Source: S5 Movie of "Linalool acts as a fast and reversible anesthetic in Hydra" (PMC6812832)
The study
The authors test linalool, a plant-derived alcohol, as a candidate anesthetic for the freshwater polyp Hydra, examining movement, surgery, live imaging, health and regeneration, and comparing it with anesthetics already in use.

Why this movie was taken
It is part of the tests of multi-channel live fluorescence imaging. A head of a transgenic "watermelon" Hydra vulgaris (AEP-derived) was mounted in a tunnel slide in 1 mM linalool and flushed with reduced glutathione, a chemical used to trigger the feeding reaction (2 mM in the caption; the main text is not consistent about the dose). The head has a ring of tentacles around a dome-shaped hypostome, which bears the mouth. Three channels are overlaid: ectoderm GFP, endoderm DsRed2 and Hoechst 33342 in nuclei. No colour key is given; by appearance these are green, magenta and blue. Single panel; scale bar 100 µm. The printed clock runs from 0.0 to 15.1 s, 0.1 s per frame; this equals the 10 fps playback, so it may be playback time rather than real time.

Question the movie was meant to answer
How do the head and mouth behave under these conditions, and how well can cell shapes and nuclear positions be followed together over time?

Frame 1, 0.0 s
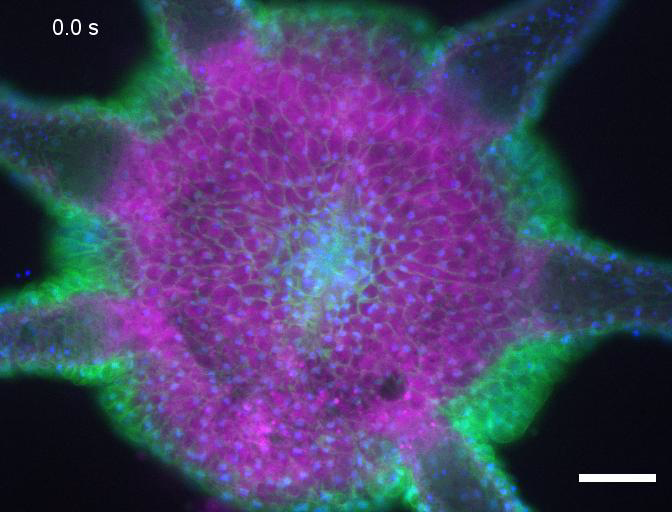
The head of a Hydra is an epithelial bilayer folded into a dome, the hypostome, ringed by tentacles; here six bases are visible, viewed from the mouth end. Ectoderm (GFP) covers endoderm (DsRed2), with extracellular matrix between. From other work, the epithelial cells of both layers are also muscle cells: ectodermal fibers run radially on the hypostome and endodermal fibers circumferentially. Hydra has no permanent mouth opening. Its closed mouth is a continuous, sealed epithelium, which must separate each time radial contraction pulls it open. Reduced glutathione, normally a cue from wounded prey, can trigger this; linalool should suppress movement, so the test is whether the mouth still responds and whether its cells remain trackable.

The mouth appears closed: no gap interrupts the tissue at the center of the dome, where a slightly elongated patch rich in GFP and crowded nuclei has little DsRed2 and a faint crease along its lower part. This may be ectoderm gathered at the mouth site. In other Hydra, sensory neurons ring the mouth and unlabelled mucous cells fill much of the endoderm there (PMC10942621), so these could also crowd the nuclei and thin the DsRed2. Around it, GFP-outlined ectodermal cells fan outward, many elongated radially. The tentacles extend beyond the field rather than being contracted into stubs, consistent with a relaxed head, though one frame cannot show immobility. Hoechst resolves many individual nuclei within these outlines, giving a baseline for following deformation.

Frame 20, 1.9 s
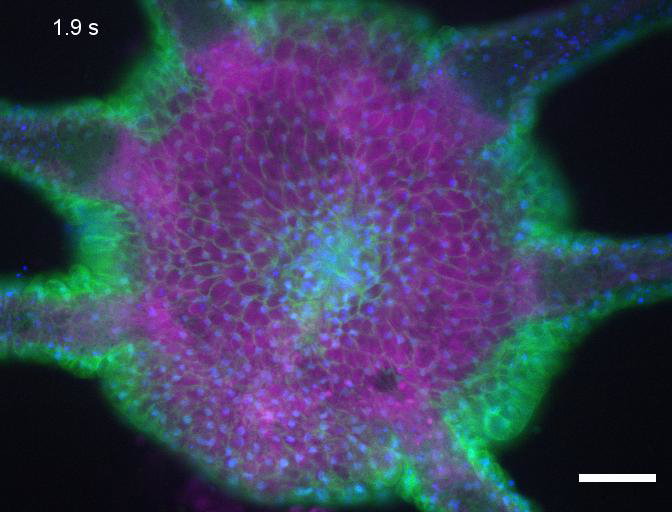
The head is deforming with its mouth still sealed. The two neighbouring tentacles on one flank draw closer together, and the ectoderm between them moves inward by roughly 30 µm, while the crowded GFP patch over the mouth site barely shifts. On that flank, the dark crease smooths out and the ectodermal outlines become more open and rounded. Most of this rounding comes in one step at about 0.9 s, when the tentacles on that flank also jump, rather than building evenly. Radial shortening by the ectodermal muscle processes could do this, but a slight tilt or refocusing of the dome would also sharpen outlines, so I would not call it the start of opening. DsRed2 falls by about 15% across the dome while GFP holds steady, which suggests bleaching more than endoderm moving away.

This qualifies the relaxed reading at the start: the head is not wholly still, and brief jumps punctuate slower drift. Weak residual contractility under linalool is plausible, though flow from the flush could also bend tentacles. Neither layer shows a tear, and many nuclei remain resolvable within their GFP outlines as the tissue changes shape.

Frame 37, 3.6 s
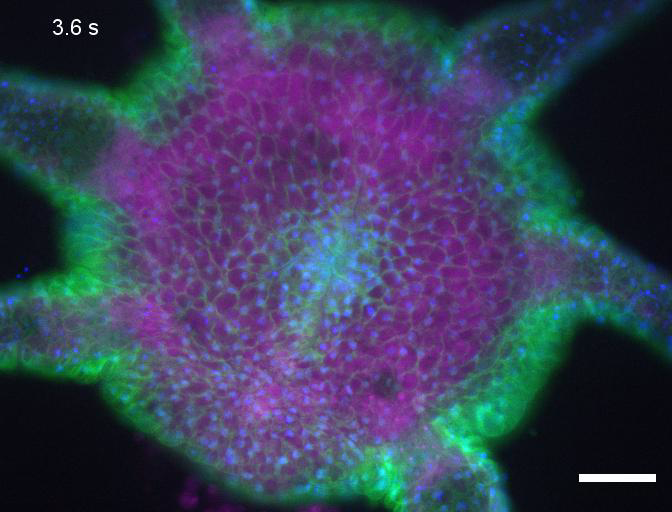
The mouth stays sealed while one tentacle makes the largest movement so far. On the flank opposite the close-set pair, the lower tentacle swings at its base by about 25 degrees between 3.3 and 3.6 s, and the next one round the ring swings the same way. The upper of the close-set pair had risen gradually, mostly before 3.3 s, and hardly moves during this swing. The central dome turns by less than 1 degree and shifts by only about 4 µm, so a twist of the whole mounted head does not explain the bend. Uneven shortening of the tentacle's longitudinal ectodermal muscle processes could, which would mean linalool has not abolished contraction; a local push from flow is still possible. If the clock is playback time, the true speed is unknown.

On the dome, many ectodermal outlines become rounder and less radially stretched, and the GFP patch looks narrower, with a faint seam-like line along it. This is probably a fold at the mouth site, since no gap appears. Many nuclei stay resolvable on the dome. In the moving shaft at 3.4 s, GFP already shows the bend while Hoechst and DsRed2 do not, so the channels were probably taken one after another and outlines and nuclei cannot be paired there.

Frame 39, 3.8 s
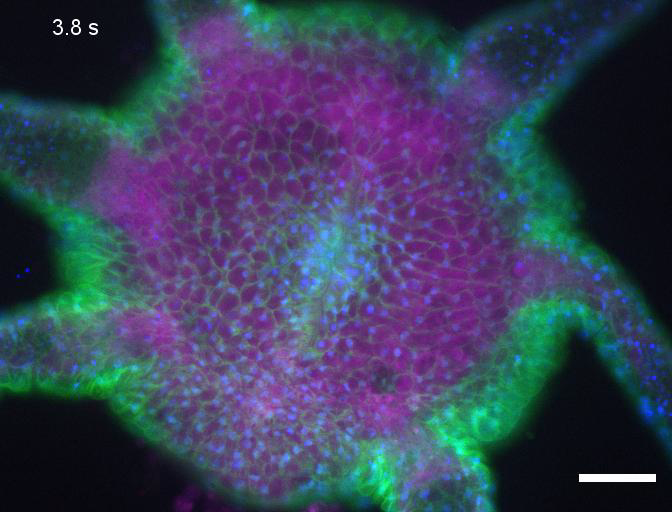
The mouth remains sealed while the flank tentacle that bent sharply keeps folding at its base, now about 55 degrees from its starting direction. Its ectoderm is squeezed into a tight, GFP-bright bend on the inner side and drawn smoother on the outer side. Stronger shortening of the longitudinal muscle processes on the inner side would produce this, but so would an outside push. The two tentacles on the opposite flank now swing by about 30 µm in the same overall direction as the bending one. The central dome neither turns nor shifts by more than about 5 µm, so a whole-head movement is unlikely, whereas flow or muscle activity in several tentacles would both fit.

Between the mouth site and the bending tentacle, the rounder ectodermal cells have become elongated radially, while cells on another sector of the dome show wider, clearer outlines. Active radial shortening should not lengthen cells this way, so the stretched sector is probably being pulled or squeezed sideways. The GFP patch is narrower and its seam-like fold longer, but no gap appears. Many nuclei still sit within resolvable outlines despite the deformation.

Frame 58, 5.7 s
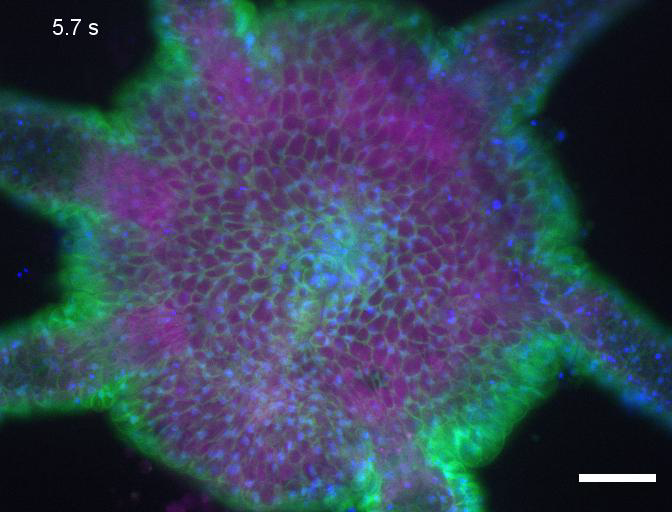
The bent tentacle holds its fold until about 4.3 s and then partly unbends, with the mouth still sealed. Its shaft stays near 55 degrees from the starting direction until 4.3 s, then eases steadily to about 37 degrees by 5.7 s, so it recovers only about a third of the bend as the tight ectodermal fold opens. The stretched ectodermal cells between mouth and tentacle recover on a different schedule: most become more compact by about 4.1 s, while the tentacle is still fully bent. Their stretch therefore does not simply follow the tentacle's angle. A brief strain across the dome, which widened slightly during the bend and narrowed again by 4.3 s, fits better, although a focus change could add to it. The cells recover without a visible tear, as an elastic, attached epithelium would. Relaxing muscle processes or a fading outside push would both allow the partial unbending, so it does not settle what caused the bend.

At the mouth site, the GFP patch becomes broader and rounder, and the seam-like fold is less distinct, with nuclei and outlines clearer inside it. The dome top has probably flattened or shifted in focus. No gap forms, so this is not opening. Many individual nuclei remain resolvable through the recovery.

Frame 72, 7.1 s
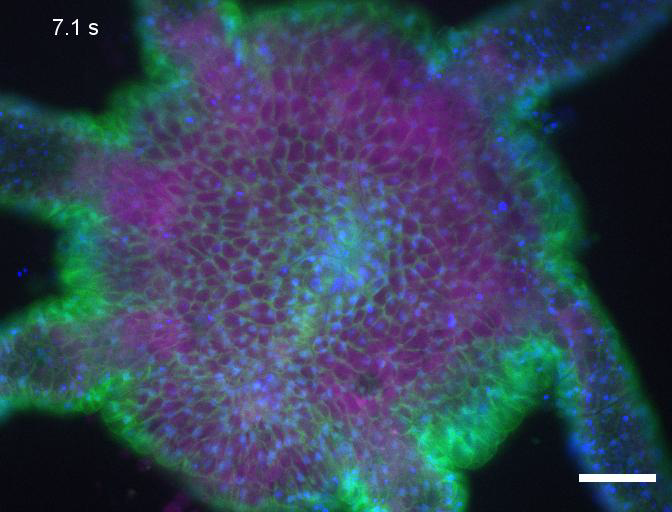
The mouth stays sealed while two neighbouring tentacles, opposite the close-set pair, swing the same way round the ring. The lower one swings fastest between about 5.9 and 6.4 s. Its shaft first arcs, then straightens by 7.1 s as the bend concentrates at its base. There the inner ectoderm crowds into a narrow angle with fine creases, so it is shortened, though whether by its own muscle processes or by a push remains unclear. The tentacle above it swings with it until about 6.6 s, then partly returns while the lower one stays bent. A single steady current therefore fits poorly, but a passing swirl or uneven muscle activity would both fit.

The dome cells beside this bend show little of the radial stretching seen at 3.8 s, so the base acts more like a local hinge here. The GFP patch narrows again without splitting, probably refolding. The tentacle's scattered Hoechst-bright nuclei, probably including those of stinging cells, travel with the shaft, but fast swings still make individual nuclei hard to follow.

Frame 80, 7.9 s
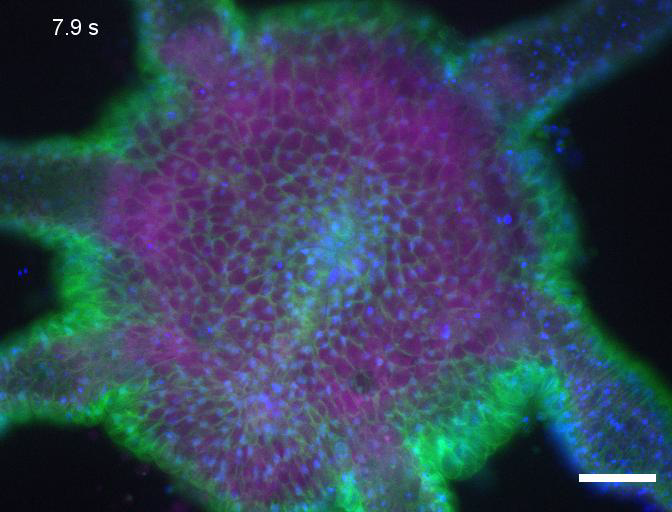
The tentacle that had hinged at its base now appears to contract along its length, while the mouth stays sealed. From about 7.4 s its shaft gradually broadens, and at 7.8 to 7.9 s it abruptly thickens to roughly 1.4 times its earlier width and swings outward. Hoechst-bright nuclei crowd together and fine transverse creases appear, as expected when longitudinal ectodermal muscle processes shorten a tube of roughly constant volume. Passive bending by flow would not readily produce this thickening and creasing together, so this is the best evidence so far for contractility persisting in linalool. A view of a different face of a rolling shaft could still exaggerate it.

Across the head, the upper of the close-set tentacles swings toward its neighbour, and a third tentacle shifts slightly, so the activity is not confined to one tentacle. The GFP patch hardly moves and shows no gap. Many dome cells and nuclei remain resolvable, whereas crowding makes individual nuclei in the contracting shaft harder to follow.

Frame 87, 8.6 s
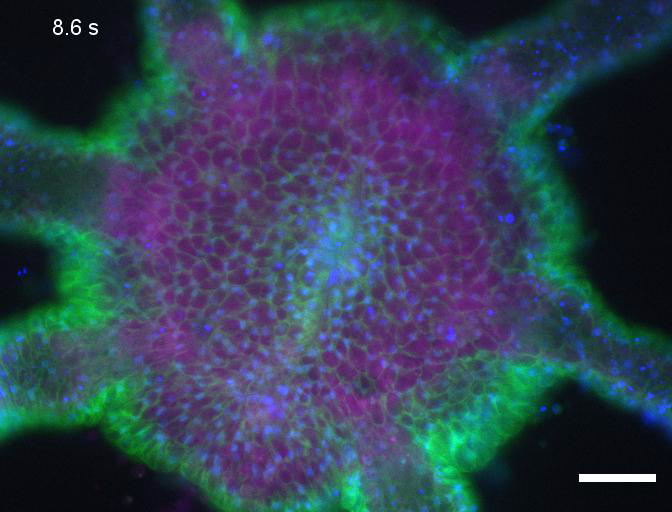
The contracted tentacle now relaxes and lengthens, while the mouth stays sealed. Its shaft is thickest around 8.0 s, then narrows to roughly 60% of that width by 8.6 s as it swings outward. The crowded nuclei spread apart, the transverse creases fade and the tight ectodermal angle at its base opens. This full cycle strengthens the case for active shortening under linalool, although shaft rolling could still contribute. The narrowing probably reflects relaxation of the longitudinal ectodermal muscle processes, with elastic matrix or circular endodermal processes restoring the slender shape; the movie cannot separate these.

Across the head, both close-set tentacles begin to broaden from about 8.3 s, each by roughly a fifth by 8.6 s. In the upper one the outer margin moves out while the inner margin stays almost still, so it is widening more than swinging. New shortening therefore starts on this flank while the opposite tentacle is still letting go. At the mouth site, the GFP patch narrows around a clearer seam, but no gap opens. As the relaxing shaft extends, its nuclei become easier to tell apart again.

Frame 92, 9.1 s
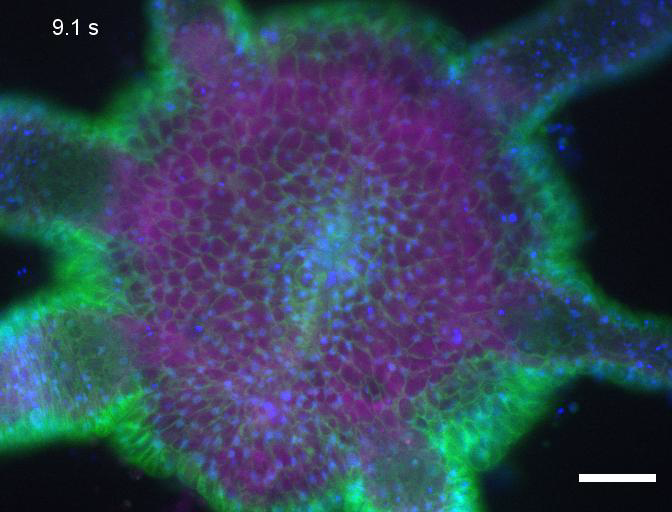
The contraction in the close-set pair now strengthens, while the tentacle that has just relaxed stays slender. The lower tentacle of the pair keeps broadening from 8.6 to 9.1 s, by a further quarter or so, and is then about 1.5 times as wide as at 8.1 s. Tissue from farther out is drawn toward the head, bringing in a zone of crowded Hoechst-bright nuclei and fine transverse creases. This repeats the signature seen on the opposite flank, so shortening of longitudinal ectodermal muscle processes is the likeliest cause, and shaft rolling alone is a weaker explanation. Its upper neighbour also widens, by a similar or slightly smaller proportion.

Neighbouring tentacles shortening as a distant one lengthens suggests local control rather than one whole-head contraction. Glutathione may be promoting this activity, since in other Hydra it induces tentacle contraction (PMC4212090), but no unstimulated head is shown here for comparison.

The mouth remains sealed along its seam, and nearby dome cells change little, so contraction in the tentacles is not accompanied by opening. Dome nuclei stay resolvable, unlike those packed in the shortened shaft.

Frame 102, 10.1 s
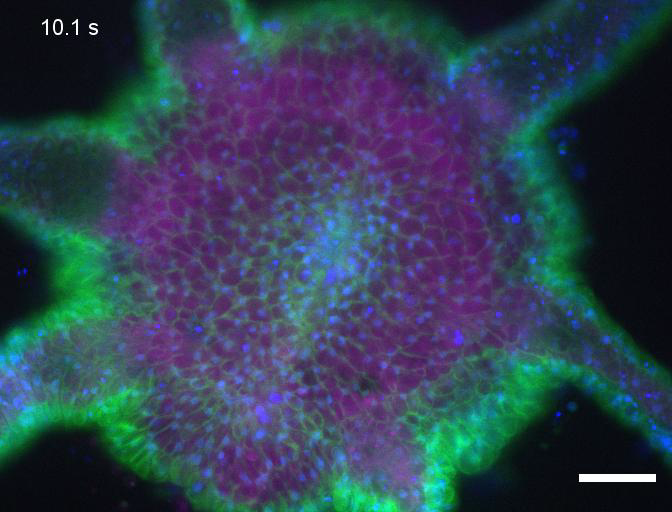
The close-set pair now relaxes, completing on this flank the shorten-and-lengthen cycle seen earlier in the opposite tentacle. The lower tentacle stays broad until about 9.4 s, then slims to roughly three quarters of its width, fastest between 9.5 and 9.8 s, and bends away from its neighbour. Its crowded, Hoechst-bright zone thins out and the transverse creases fade, as expected if its longitudinal ectodermal muscle processes let go. The upper tentacle slims by a similar proportion, starting slightly earlier. The two therefore relax at overlapping but not identical times, which fits local control better than a single flow pulse. Loose Hoechst-positive bodies beside the opposite flank hold their places during these movements, so a strong current is unlikely there unless they are stuck down.

The slender tentacle opposite pivots at its base toward the neighbouring tentacle without thickening, so this swing alone could be passive.

The mouth stays sealed. Its GFP patch broadens slightly and the seam fades, while surrounding outlines soften, so the dome has probably shifted in focus or flattened rather than begun to open. Many dome nuclei remain followable.

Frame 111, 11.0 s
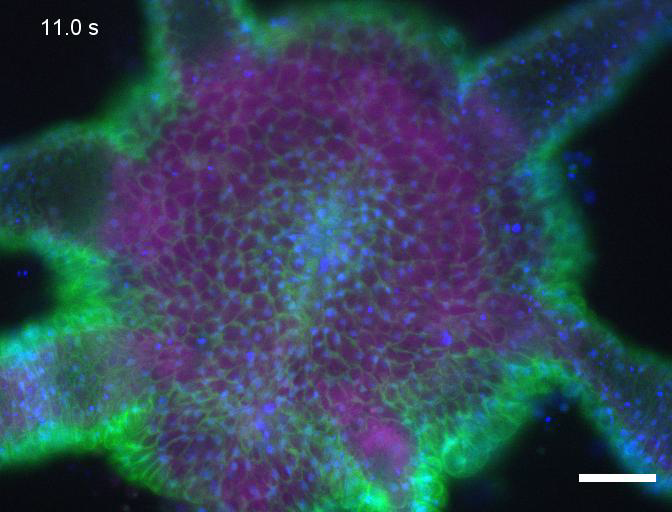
Two tentacles on opposite flanks appear to be shortening again, with the mouth still sealed. The slender tentacle that only pivoted before now thickens, gradually from about 10.6 s, to roughly 1.2 times its width near the base and 1.4 times farther out by 11.0 s. In the lower tentacle of the close-set pair, the Hoechst-crowded zone moves steadily back toward the head as fine transverse lines reappear and the shaft widens again by about a fifth. This suggests another round of longitudinal ectodermal shortening, here overlapping on both flanks. Local control therefore does not mean strict alternation, and a shared trigger or coincidence would both fit.

The upper tentacle of the pair swings toward its neighbour, mostly after 10.8 s, without clear thickening, so that motion could be passive. The central dome shifts by nearly 10 µm toward the close-set flank, probably pulled by the shortening there, though the mount could also have moved.

The GFP patch narrows and its seam becomes more distinct, again without a gap. At another tentacle base, DsRed2 becomes compact and bright, probably endoderm bunching or entering focus. Many dome nuclei remain followable.

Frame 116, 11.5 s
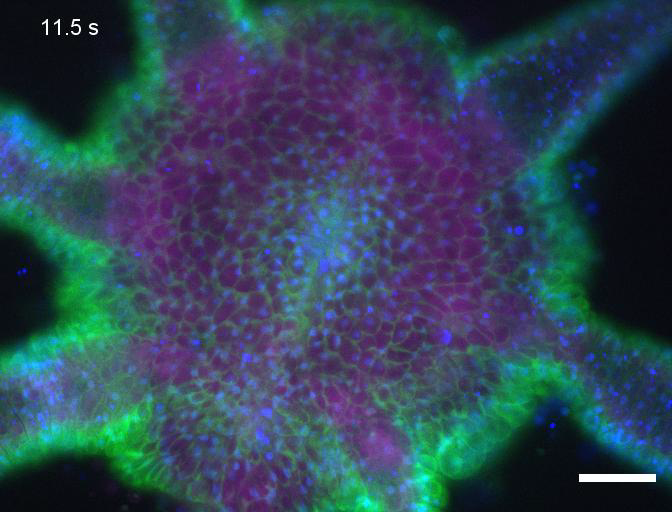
The upper tentacle of the close-set pair now flicks away from its neighbour, while the mouth stays sealed. It barely moves until 11.2 s, swings sharply by 11.3 s, then continues more slowly. Its outer ectoderm folds into a tighter angle at the base as the tissue bridging the pair is drawn smooth, and a Hoechst-crowded zone moves in from farther out, shortening the nucleus-poor stretch near the head. One-sided shortening of longitudinal ectodermal muscle processes fits this. The visible shaft narrows slightly rather than thickens, however, so shaft rolling or an outside push remains possible.

The tentacle on the opposite flank keeps thickening, by about another third between 11.0 and 11.5 s, so its shortening is still building. The lower close-set tentacle keeps its crowded zone and fine transverse lines but starts to slim.

On the dome sector facing the thickening tentacle, ectodermal cells are drawn out radially, probably as passive strain between moving parts of the head. Outlines and nuclei elsewhere become clearer, partly because DsRed2 continues its steady fading, with a slight tilt or focus shift also possible. The GFP patch looks rounder over a persistent seam without a gap, so the tentacle's abrupt swing does not pull the mouth open.

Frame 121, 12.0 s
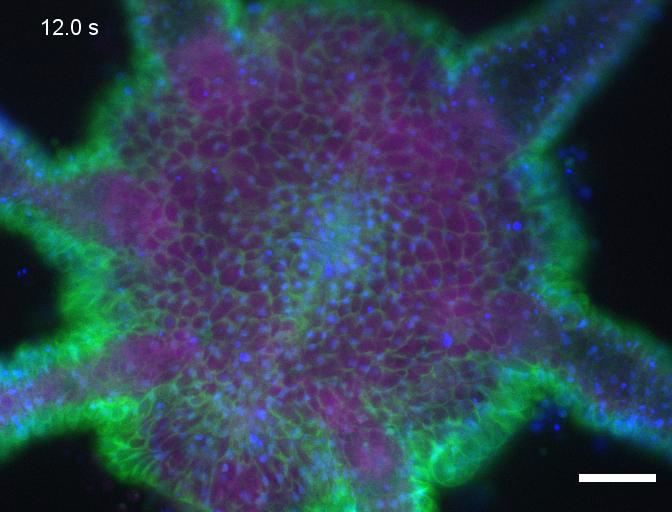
The close-set pair now relaxes again, this time with both tentacles slimming together, while the mouth stays sealed. The lower tentacle narrows by roughly a quarter, fastest between about 11.6 and 11.8 s. Its fine transverse lines fade and its dense nuclei spread out, as expected when longitudinal ectodermal muscle processes let go. The upper tentacle also slims, and its Hoechst-crowded zone retreats outward. This makes active shortening more likely for its earlier flick, though shaft rolling is not excluded.

At both bases DsRed2 becomes more prominent as the GFP haze over it thins. The endoderm is probably less covered by bunched ectoderm, or has moved into focus; increased DsRed2 production would be far too slow. The tentacle on the opposite flank reaches its broadest at about 11.7 s and remains broad, so relaxation is again local rather than head-wide.

On the dome sector facing that broad tentacle, the radially drawn-out ectodermal cells lose their stretch and shorten toward the mouth as the pair relaxes, which suggests that their strain was partly set from across the head. The GFP patch shows faint fine creases but no gap. Surrounding nuclei and outlines stay resolvable, so the dome remains trackable while its tentacles change shape.

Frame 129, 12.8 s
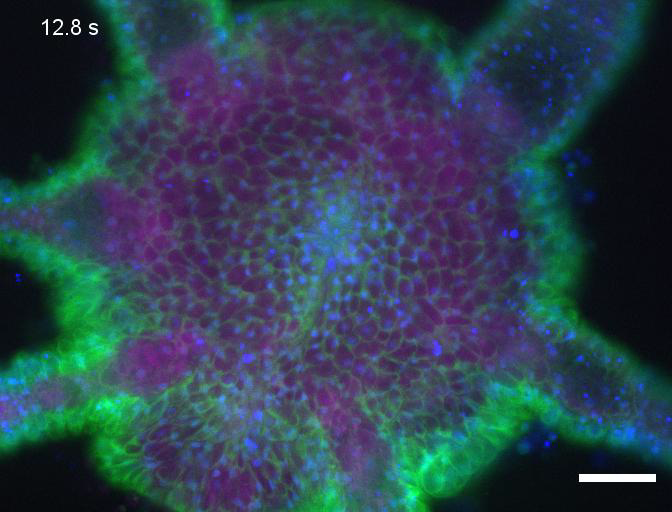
The contracting activity now shifts to the upper of the two tentacles facing the close-set pair, while the mouth stays sealed. Its shaft swings outward and broadens to roughly 1.3 times its width, mostly after 12.4 s. Shortening of longitudinal ectodermal muscle processes would do this, but its nuclei do not clearly crowd and creases are not obvious, so rolling remains possible. Its lower neighbour slims a little as the other thickens, again consistent with local control.

The upper close-set tentacle swings toward its partner, mostly by about 12.4 s, without thickening, so this could be passive recoil. A DsRed2-poor zone with a sharp edge appears at its base, probably because the endoderm there tilts out of focus; lost expression would take far longer.

On the dome sector nearest the broadening tentacle, ectodermal cells that had become narrow radially and long around the dome turn into more even polygons, so the strain there has eased. The GFP patch narrows over a sharper seam, without a gap, and many nuclei remain followable.

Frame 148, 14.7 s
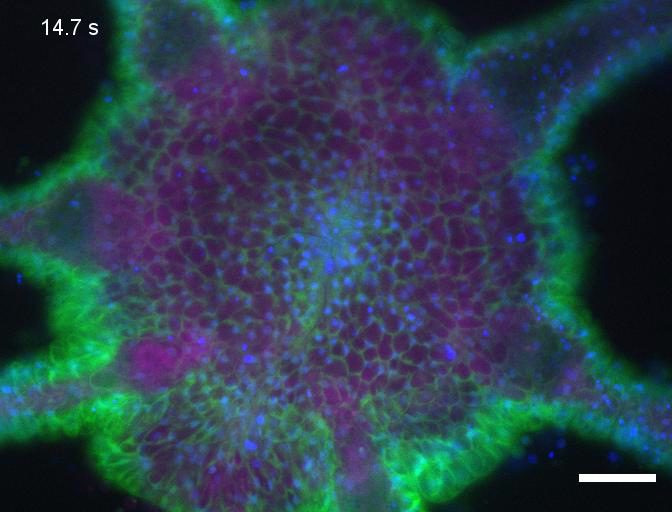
The upper of the two tentacles facing the close-set pair completes its contraction and relaxes, while the mouth stays sealed. It first flicks toward its neighbour as it reaches its broadest, between 12.8 and 13.0 s, then slims by about a third, fastest between 13.1 and 13.5 s, and is slenderest near 14.3 s. This reversal supports active shortening at 12.8 s, though shaft rolling could still contribute.

As it lengthens, nuclei on the visible face of the lower tentacle draw toward the head and crowd together. A DsRed2-poor zone forms at its base, followed by a DsRed2-containing patch moving inward. Longitudinal shortening could pull this tissue in. However, the shaft narrows by about a fifth instead of thickening, and a bright group of nuclei along its lower margin hardly moves inward. Rolling, or bending out of the viewing plane, therefore explains this at least as well, and it should not be counted as a clear contraction.

On the adjoining dome sector, ectodermal cells become wider, clearer polygons, probably through passive strain or a tilt into focus. The GFP patch and its seam persist without a gap, and many dome nuclei remain followable within their outlines.

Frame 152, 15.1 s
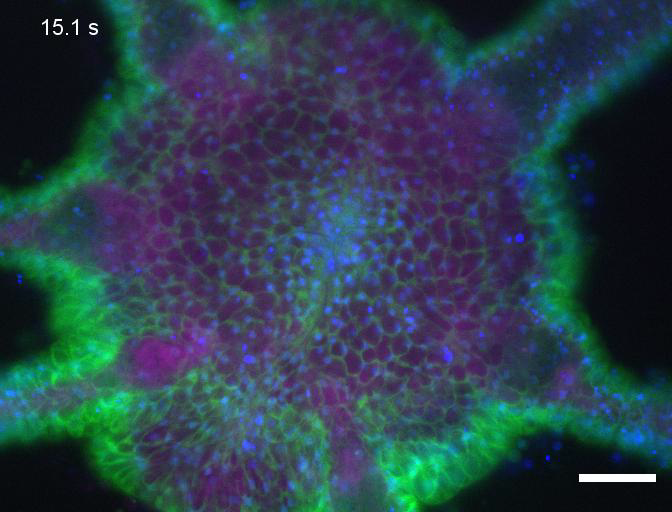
The upper of the two tentacles facing the close-set pair broadens again, and the mouth is still sealed as the recording ends. It had begun to widen at about 14.4 s and gains roughly another 10% by 15.1 s, with both margins moving apart and its nuclei showing across a wider shaft. Renewed shortening of longitudinal ectodermal muscle processes is the likely cause, although rolling is possible in so short an interval. The lower one stays slender, with its crowded nuclei and small DsRed2 patch little changed, so it shows no clear thickening of its own.

The dome barely changes: the seam through the GFP patch persists without a gap, and cell outlines and nuclei can still be matched. By now DsRed2 over the dome has fallen by nearly half since the start while GFP is almost unchanged, most simply through bleaching, so endodermal brightness cannot be compared across the movie. Overall, tentacle activity continues in linalool and glutathione without mouth opening. Without controls, this movie cannot show whether linalool blocked opening or glutathione drove the tentacle activity.

